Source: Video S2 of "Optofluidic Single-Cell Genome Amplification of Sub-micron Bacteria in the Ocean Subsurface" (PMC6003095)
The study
The authors take concentrated, frozen-and-thawed seawater plankton from the northwestern Sargasso Sea, inject it into a microfluidic chip, pick single sub-micron cells by eye, move them with an infrared (976 nm) optical trap into reaction chambers, and amplify and sequence their genomes.

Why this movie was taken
It records the cell sorted to make one single-cell amplified genome, E01.OSU.005, assigned to the E01-9C-26 marine group (Gammaproteobacteria), from 250 m depth. The view is inside the chip, in a single greyscale panel, on an inverted microscope with phase-contrast/fluorescence optics. No fluorescent marker is described for this movie, and the imaging mode is not stated in its caption. There is no printed clock, label or scale bar; frame interval, magnification and whether the trap is on are not stated. The file has 188 frames, of which about 84 are distinct, so many repeat.

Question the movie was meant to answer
What does the selected cell look like among the other objects in view, where is it, and does it move differently from them?

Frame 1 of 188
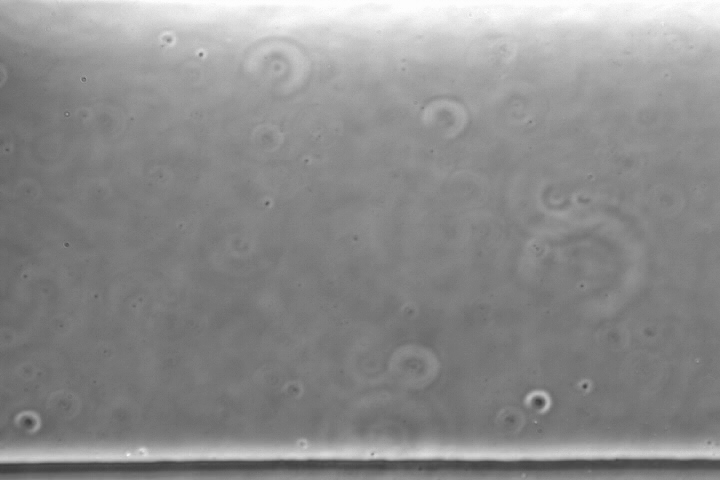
The system is a thawed suspension of Sargasso Sea plankton from 250 m, held in a microfluidic channel whose straight wall borders the field. Bacteria from such depths are often under a micron across, with little cytoplasm to bend light, so without a label each living or dead cell is barely distinguishable from a detrital particle or a large virus-like aggregate. Suspended cells this small are jostled by water molecules and typically diffuse about a micron in a second, while flow carries all of them together. Freezing may have stopped any swimming, so motion alone would not prove life. A focused 976 nm beam pulls in a cell because its refractive index exceeds that of water, letting the operator carry it to a chamber where its genome is amplified.

The movie asks which object is the chosen gammaproteobacterium and whether it moves unlike its neighbours. The captions of the companion movies say that the sorted cell can be recognised by Brownian motion at the centre of the frame, and a compact dark dot lies almost exactly there, well separated from the next particle. It is the natural first candidate. The broad rings are objects at other depths, so ring size does not measure cell size. One frame cannot show diffusion, flow or trapping.

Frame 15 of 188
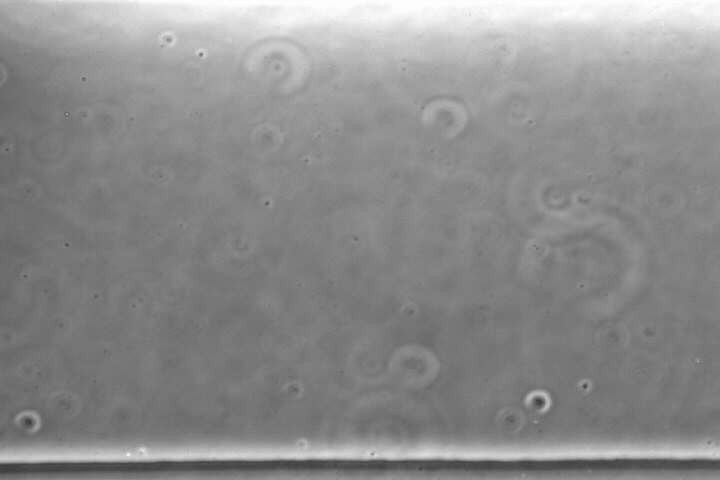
Nothing in the viewed layer is free to wander over this interval: the compact dots, the broad rings and the dark speck at the centre of the field all stay fixed, although the successive images are truly different ones. The central speck holds its place to within a few hundredths of its own width. A freely suspended sub-micron cell should wander by Brownian motion, so these particles are stuck to the chip surfaces, are dirt in the optical path, or are being held. Fixed particles also cannot report flow, so still fluid is likely but not shown.

The central speck looks no different from a stuck particle here. In two companion movies, though, the particle at nearly the same place in the view is equally motionless at first and then wanders, as a cell held by the optical trap and released would. The central speck is therefore probably the chosen gammaproteobacterium sitting in the trap, although the laser's state is not recorded and temporary adhesion would look the same.

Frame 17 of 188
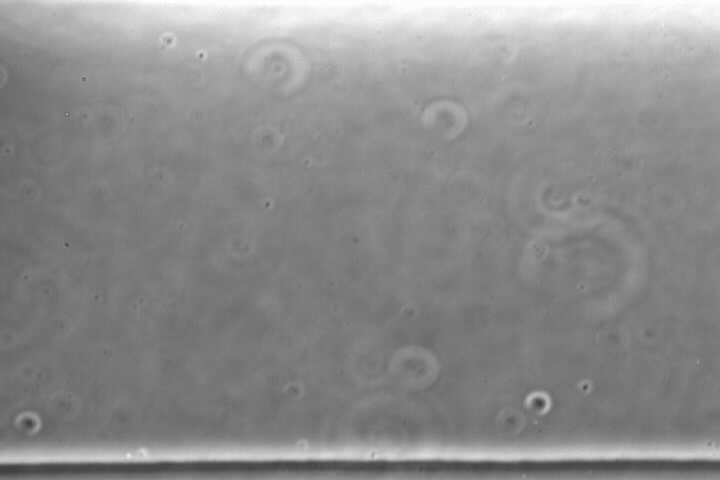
The central speck makes its first independent move. Compact dots, rings and wall shift slightly together, so the chip moves relative to the camera, but the speck steps about twice as far toward the wall, having been almost perfectly still until now. That is what a cell let go by a trap might do at once, and in two companion movies the target also starts to move with a similar small jolt of the whole field. One step cannot separate release from a brief slip of a held or stuck particle.

The shared shift also helps to sort the other objects: particles that keep pace with the wall are probably stuck to chip surfaces, whereas a few tiny dark dots on the side away from the two strongest rings do not move at all and are more likely dirt in the optical path than plankton. Several faint specks soften or fade at the same time. A slight focus change would explain this better than many cells moving together, because sub-micron bacteria give so little contrast that a small defocus can hide them.

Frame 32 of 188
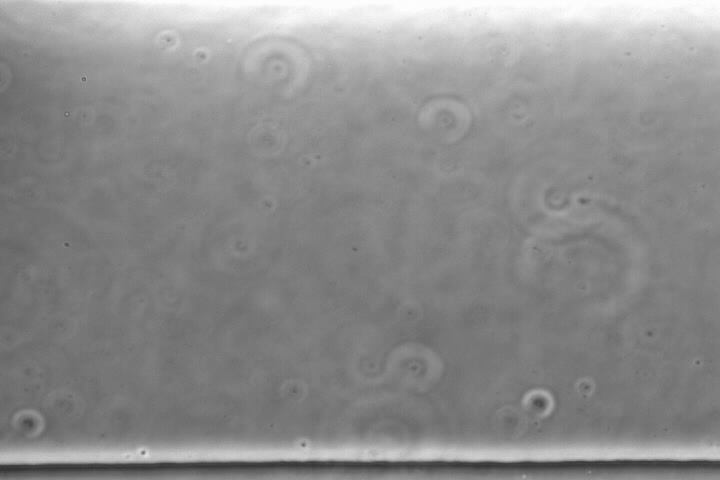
The central speck is now free: it wanders in steps of up to nearly its own width between successive distinct images, ending about two widths closer to the nearby wall after weaving back and forth along the channel. It does this while every other visible particle holds still, and most of the move toward the wall comes before any change of focus. A sub-micron cell in still water would wander like this by Brownian motion, with no need for swimming, although detritus would too. Coming straight after complete stillness, the change fits release from the optical trap better than a particle that had always been free. Detachment from a surface is possible, and the laser itself is not seen.

Late in the interval the viewed depth shifts: several compact dots spread into rings while others in mid-channel and near the far side sharpen, all without moving sideways. The operator is probably following the cell through the channel's depth or searching around it. The few tiny dark dots that stay sharp throughout are almost certainly dirt in the optics.

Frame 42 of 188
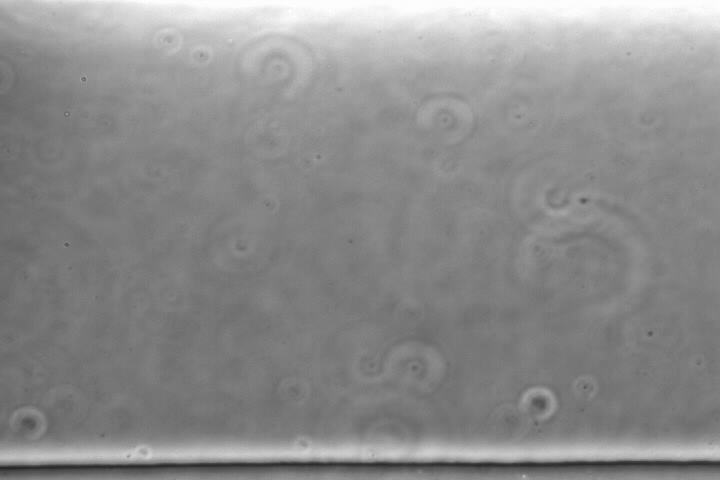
The dark speck near mid-channel is behaving like a freely suspended sub-micron particle. It moves away from the nearby wall, mostly early in the interval and then very little, while the ringed particles around it hold their places. This reverses its earlier step toward the wall, so steady flow is unlikely and Brownian motion is the simplest explanation. A directed swimmer would more probably have kept its heading. A carried cell would normally be pulled steadily along one path, and there is no sign of that yet.

At the end the focal plane shifts again: particles at the wall edge blur into rings while a few others in the channel sharpen. The wandering speck fades slightly but stays visible, so it probably lies close to the plane being viewed. Its small size and independent movement make it the strongest candidate so far for the selected gammaproteobacterium, although a detrital fragment or large virus-like particle could diffuse in the same way.

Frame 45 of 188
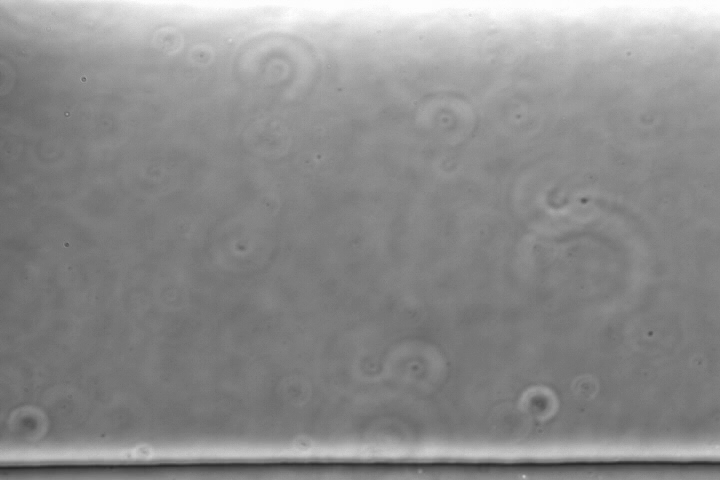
The candidate speck in mid-channel is slipping out of the viewed plane while it keeps wandering. It goes from a crisp dark dot to a faint smudge and moves along the channel by close to its own width, more than the slight shared shift of the fixed particles. Over the same frames a small ringed particle near the wall loses its dark centre, while a few particles farther into the channel sharpen without moving. These opposite changes in stationary objects mean the focal plane is still shifting, and a sub-micron cell bends so little light that a small defocus could nearly erase it.

The speck may also have diffused in depth, which these frames cannot separate from refocusing. Its fading is therefore not evidence of swimming, lysis or capture. The smudge continues the dark dot's track with no gap and no rival particle nearby, so it is very probably the same free particle. It is not being carried along one path, so there is no sign of the trap pulling it.

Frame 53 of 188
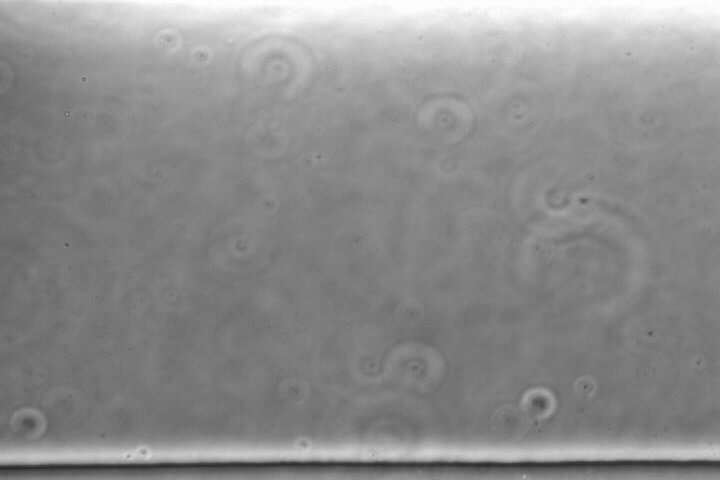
The candidate cell drifts through the plane of focus. While the fixed rings stay unchanged in the first part of the interval, the dark smudge turns into a speck with a bright centre, so the particle itself has probably moved in depth. A tiny cell reverses its contrast in this way when it crosses the focal plane. It also jitters sideways by about half its own width, first along the channel and then back, as Brownian motion would make it do in all three dimensions.

Late in the interval the viewed depth reverses: the small ringed particle near the wall regains its dark centre, and two particles farther into the channel lose their sharp cores and become faint rings, all without moving sideways. The candidate turns dark again with this change, so refocusing explains its return. The operator may be bringing the cell back into view. No other particle travels relative to its neighbours, and there is no evidence of swimming, flow or renewed trapping.

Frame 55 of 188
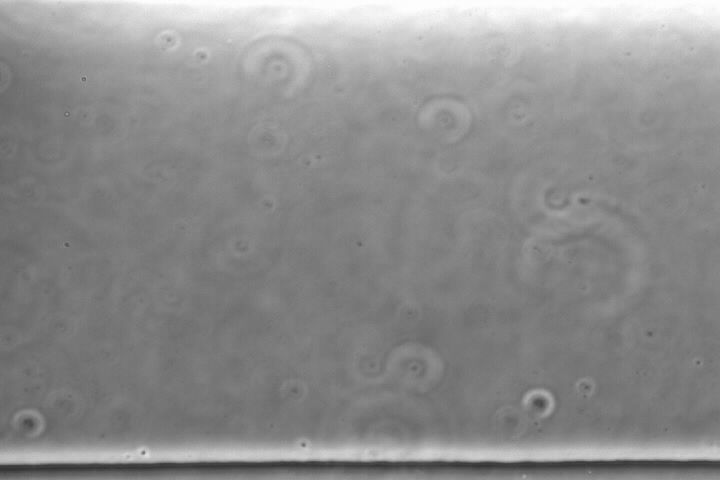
The candidate cell comes back into view as a compact dark dot and takes a Brownian step as it does so. It now lies about its own width away from its last place, both along the channel and nearer the wall, while the ringed particles shift only slightly together. Its return supports the idea that a change of depth relative to the focal plane, not lysis or departure, had faded it. The viewed depth is still shifting: stationary particles at the wall edge also tighten from pale rings into dark-centred dots, and a few faint specks elsewhere sharpen with them. Those specks keep their places, so they are probably surface-bound particles newly in focus rather than new arrivals.

One step is too short to distinguish diffusion from slow swimming, and the earlier reversals favour diffusion. The speck is neither drawn steadily along a path nor carried away from its neighbours, so renewed trapping is not evident. It remains the best candidate for the chosen gammaproteobacterium, though detritus of similar size would look the same.

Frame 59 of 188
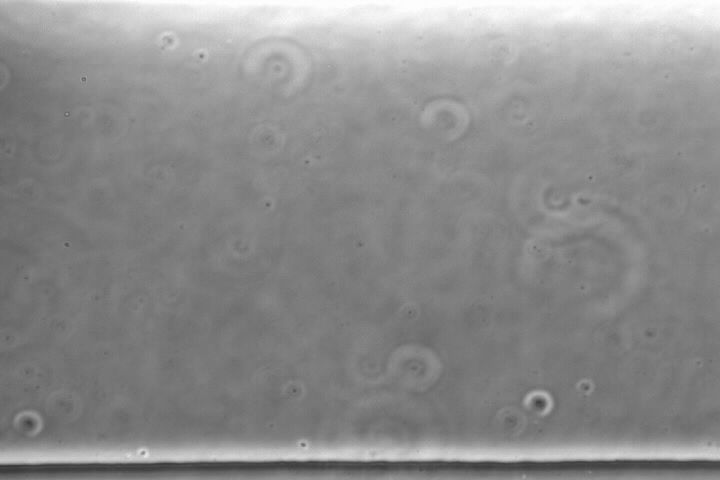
The candidate cell almost pauses, moving by less than half its width, and stays about as dark as before. So small a step is within the spread of Brownian jostling over so short an interval and does not mean that it has been caught or has stuck. The suspension shows no visible flow or transport.

The viewed layer moves again, mostly late in the interval. A few small particles in mid-channel, beside the large broad ring and near the wall sharpen into dark dots, while others toward the far end of the channel blur. All keep their sideways positions, so refocusing explains this better than migration of cells. The faintest specks near the wall come and go with the same refocus. They give no sign of wandering, so they are probably surface-bound particles rather than free cells. The candidate remains distinct from the newly sharpened dots because it alone has a record of moving while they stay fixed.

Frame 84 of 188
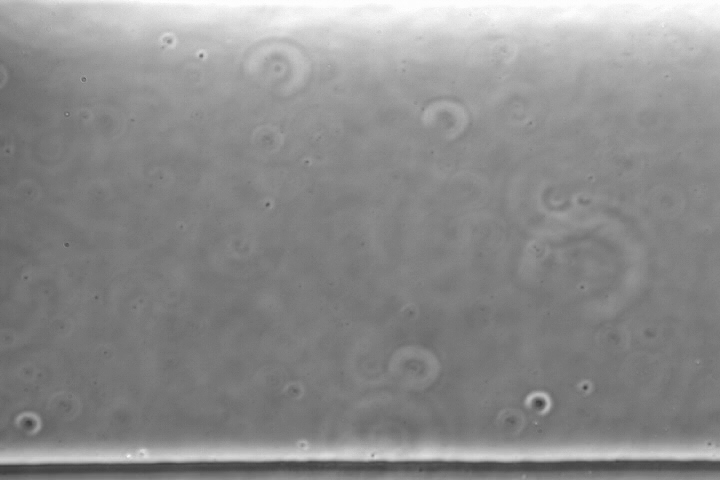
The candidate cell is the only particle seen to move in the field. It wanders back and forth along the channel by about its own width and slightly toward and away from the wall, ending less than a width from where it began, while every other particle stays in place. The focus is steady for most of this time, so the motion is the particle's own. Such small, reversing steps are what Brownian motion predicts; a swimmer or a cell dragged by the trap would have gone farther.

Near the end the viewed layer shifts. The small ringed particle near the wall gains a dark centre, and a dot on the far side of mid-channel sharpens, while a particle at the wall edge loses its dark core. All keep their sideways positions, which supports adhesion to the chip surfaces. The candidate loses about a third of its contrast but remains visible throughout. Some of that fading comes before the refocus, so it has probably also diffused a little in depth. Neither lysis nor capture is shown.

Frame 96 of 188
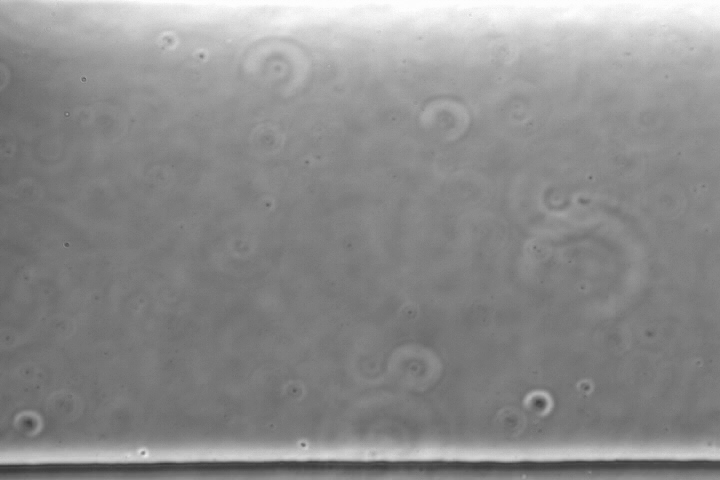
The candidate cell makes its longest move so far: it travels about three of its own widths along the channel, step after step in the same sense, while all other particles hold their places. More than half of this comes at steady focus, so defocus does not explain it. Slow flow, weak swimming or a run of like-signed Brownian steps could each do this. It had earlier wandered the opposite way along the channel, which favours Brownian motion, but with no second free particle in view a slow drift of the water cannot be excluded. The move is gradual and does not look like transport by the trap.

Late in the interval the viewed layer shifts and almost undoes the previous change: the small ringed particle near the wall loses its dark centre and two compact dots across the channel soften, while two particles at the wall edge regain dark cores. Each keeps its sideways position, which fits particles stuck at different depths. The candidate is faint but can be followed in every distinct image, so its identity is secure.

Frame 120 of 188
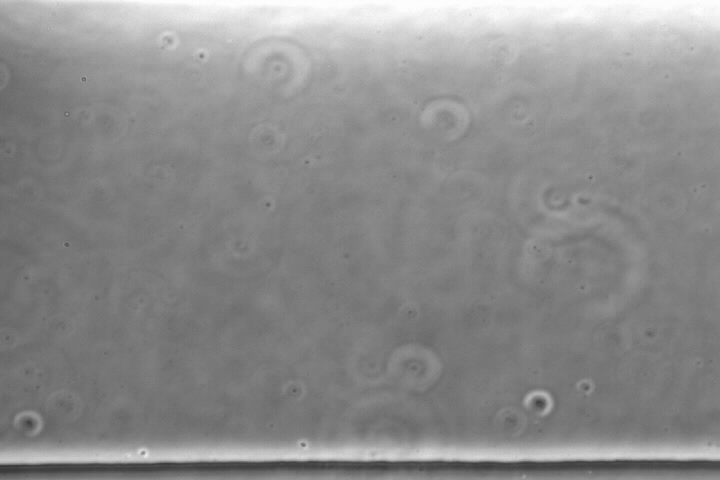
The candidate cell drifts toward the nearby wall by more than twice its own width, in many small steps, and slightly along the channel. Its ringed neighbours hold their places throughout. It can be followed in every distinct image, so this is one particle. Brownian motion allows a run like this, and its earlier moves toward and away from the same wall make a steady current or a swimmer holding one heading unlikely. There is no abrupt or long-distance transport by the trap, and detritus could diffuse equally well.

Meanwhile the viewed layer moves away and then comes back. Around the middle of the interval, the small ringed particle near the wall gains a dark centre and particles at the wall edge soften; by the end both have largely reversed. Because their sideways places never change, this is another out-and-back refocus over surface-bound particles. The candidate weakens while the focus is away and darkens again when it returns, as a sub-micron particle close to the viewed layer should.

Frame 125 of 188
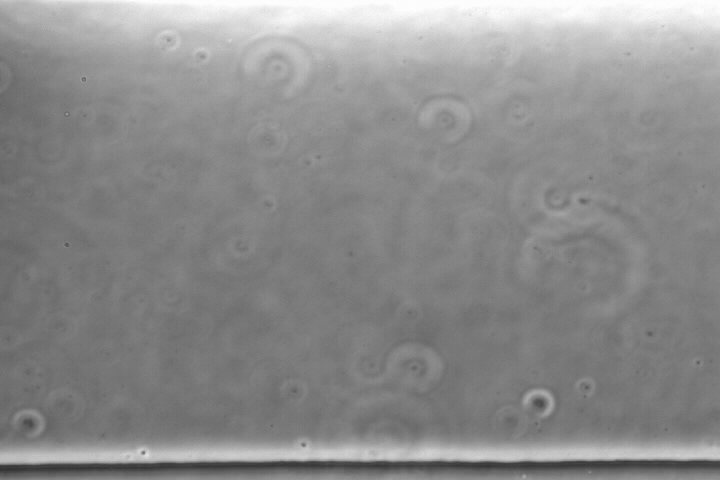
The suspension shows no flow or trap-driven transport, and the viewed layer moves again. Small particles near the far side, in mid-channel and inside the large broad ring lose their dark cores, while a speck near the wall beyond that ring tightens into a compact dot. All keep their sideways places, so refocusing past surface-bound particles explains this better than movement of cells.

The mid-channel candidate stays clearly visible throughout. It nearly holds still at first, then late in the interval takes a step along the channel and slightly away from the wall, while its ringed neighbours do not follow. This partly reverses its drift toward the wall, as Brownian motion of a free sub-micron particle would. The step is nearly the speck's own width, several times the slight shared shift that accompanies the refocus, so it is real movement. A detrital fragment could do the same, so it remains the leading candidate for the chosen gammaproteobacterium without being proved to be a cell.

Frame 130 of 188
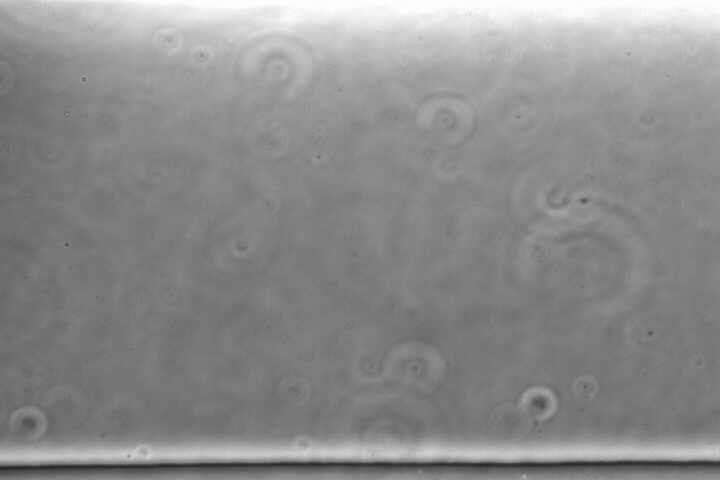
The mid-channel candidate keeps wandering as a free sub-micron particle would. It takes another step along the channel, parallel to the wall, early in the interval and then almost stops, while its ringed neighbours hold their places. The viewed layer is already shifting slightly during the step and shifts more afterwards: two particles at the wall edge lose their dark cores, the rings broaden, and a few dots farther along the channel tighten. The step is several times larger than the slight shared shift of the fixed particles, and the speck keeps its compact shape, so defocus is a poor explanation for it.

The speck also stays clearly visible through the refocus. Brownian motion is enough to explain a brief step; a flow or a trap's pull would be expected to carry it farther, and none is evident. Its independent motion supports suspension, but detritus could do the same, so motion alone does not prove that it is a cell.

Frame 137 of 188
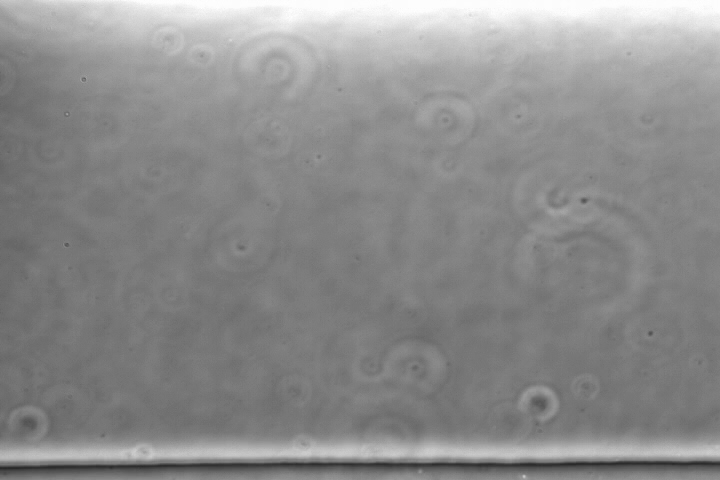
The mid-channel candidate takes another independent step, as a free sub-micron cell jostled by water molecules would. Early in the interval it moves about its own width toward the nearby wall while its ringed neighbours hold their places, then it creeps slightly along the channel and back from the wall. The previous step ran parallel to the wall, so the heading has changed. That fits Brownian motion better than steady flow, persistent swimming or transport by the trap.

The viewed layer shifts by similar small amounts during and after that step: the small ringed particle near the wall loses its dark centre, while the core of a ringed particle across mid-channel tightens into a dark dot. Refocusing past fixed particles explains these opposite changes, but the fixed particles' sideways shift is far too small to account for the candidate's step. The candidate remains a clear dark dot until it weakens at the end, when the focus is already steady, so it is probably starting to diffuse in depth. Its repeated independent steps strengthen the case for suspension, but not for life.

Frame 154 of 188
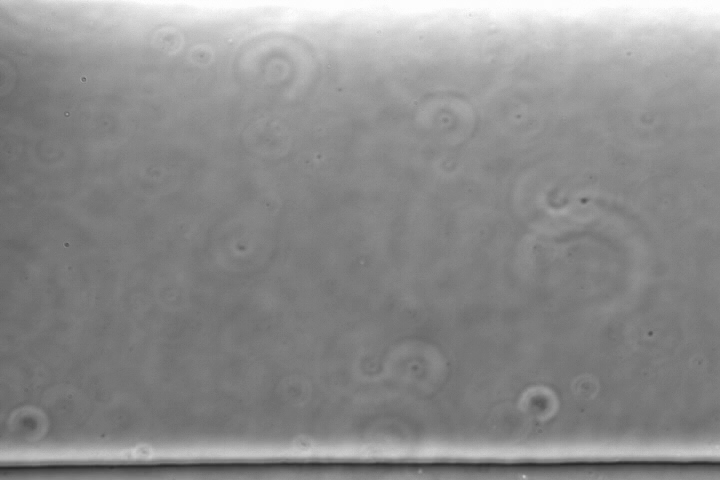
The mid-channel candidate is now moving in depth as well as sideways, as a freely suspended sub-micron particle should. It first moves about two of its own widths farther toward the nearby wall as a dark dot, fades almost completely around mid-interval, then reappears in nearly the same place with a bright centre. Near the end it steps back from the wall and more than its own width along the channel.

A tiny cell reverses its contrast in this way when it crosses the plane of focus. Its fixed neighbours keep their dark cores and ring sizes unchanged throughout, so the particle itself moved in depth rather than the focus. This is the same reversal that it showed once before at steady focus, and its own depth diffusion will also have contributed to some of its other fadings.

Brownian motion explains both the depth change and the sideways reversal. A trap could push or hold a cell at a new depth, but this one keeps wandering, so it is not being held. Detritus of similar size remains possible.

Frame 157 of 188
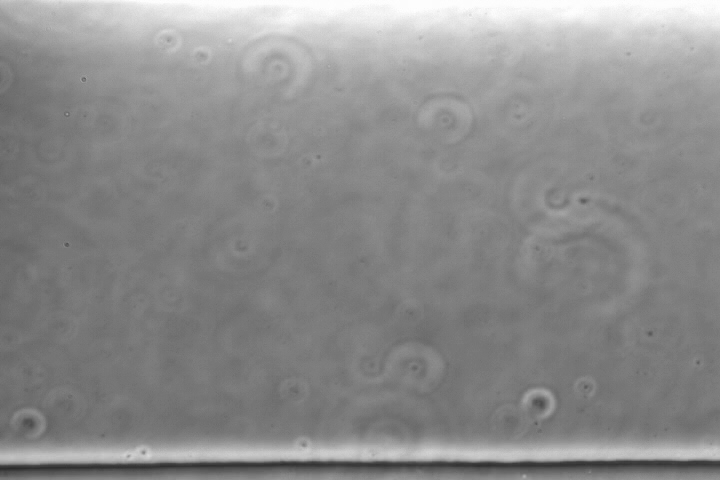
The suspension is again viewed at a different depth, with no visible flow, swimming or trap-driven transport. The small ringed particle near the wall gains a dark core and its ring tightens, and a dot farther along the channel sharpens, while a ringed particle on the other side of mid-channel loses its dark core. All keep their sideways places apart from a slight shared shift, so refocusing past surface-bound particles explains these opposite changes.

The mid-channel candidate stays in almost the same place but turns from a bright-centred speck into a faint, darker smudge. Because the viewed layer moved too, this reversal is not further evidence of diffusion in depth. It does suggest that the particle lies close to the plane being viewed, where a small depth change can flip a sub-micron cell's contrast.

A faint ring also emerges between the candidate and the wall. A ringed particle was in that same place at the start of the movie, so it is a fixed particle coming nearer focus rather than a free cell diffusing in.

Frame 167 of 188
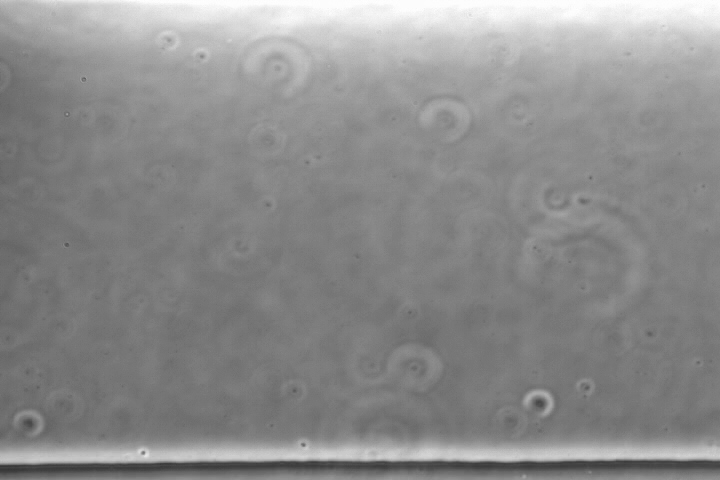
The candidate cell again drifts through the plane of focus while wandering sideways. With the fixed rings unchanged for most of the interval, it moves nearly two of its own widths along the channel and more than one away from the wall. Over the same images its faint dark smudge becomes a pale-centred ring. That is its third contrast reversal and the third at steady focus, so the particle itself has moved in depth as well as sideways. Brownian motion in three dimensions explains all of this, with no sign of trapping.

A late refocus follows. The small ringed particle near the wall tightens around a dark core, and two dots on the wall edge sharpen, while a dot farther along mid-channel blurs. The faint ring between the candidate and the wall also gains a dark centre without travelling, as a fixed particle coming into focus would. The candidate becomes a compact dark dot at the same moment and takes a small step back along the channel. It can be followed in every distinct image, though detritus could still move this way.

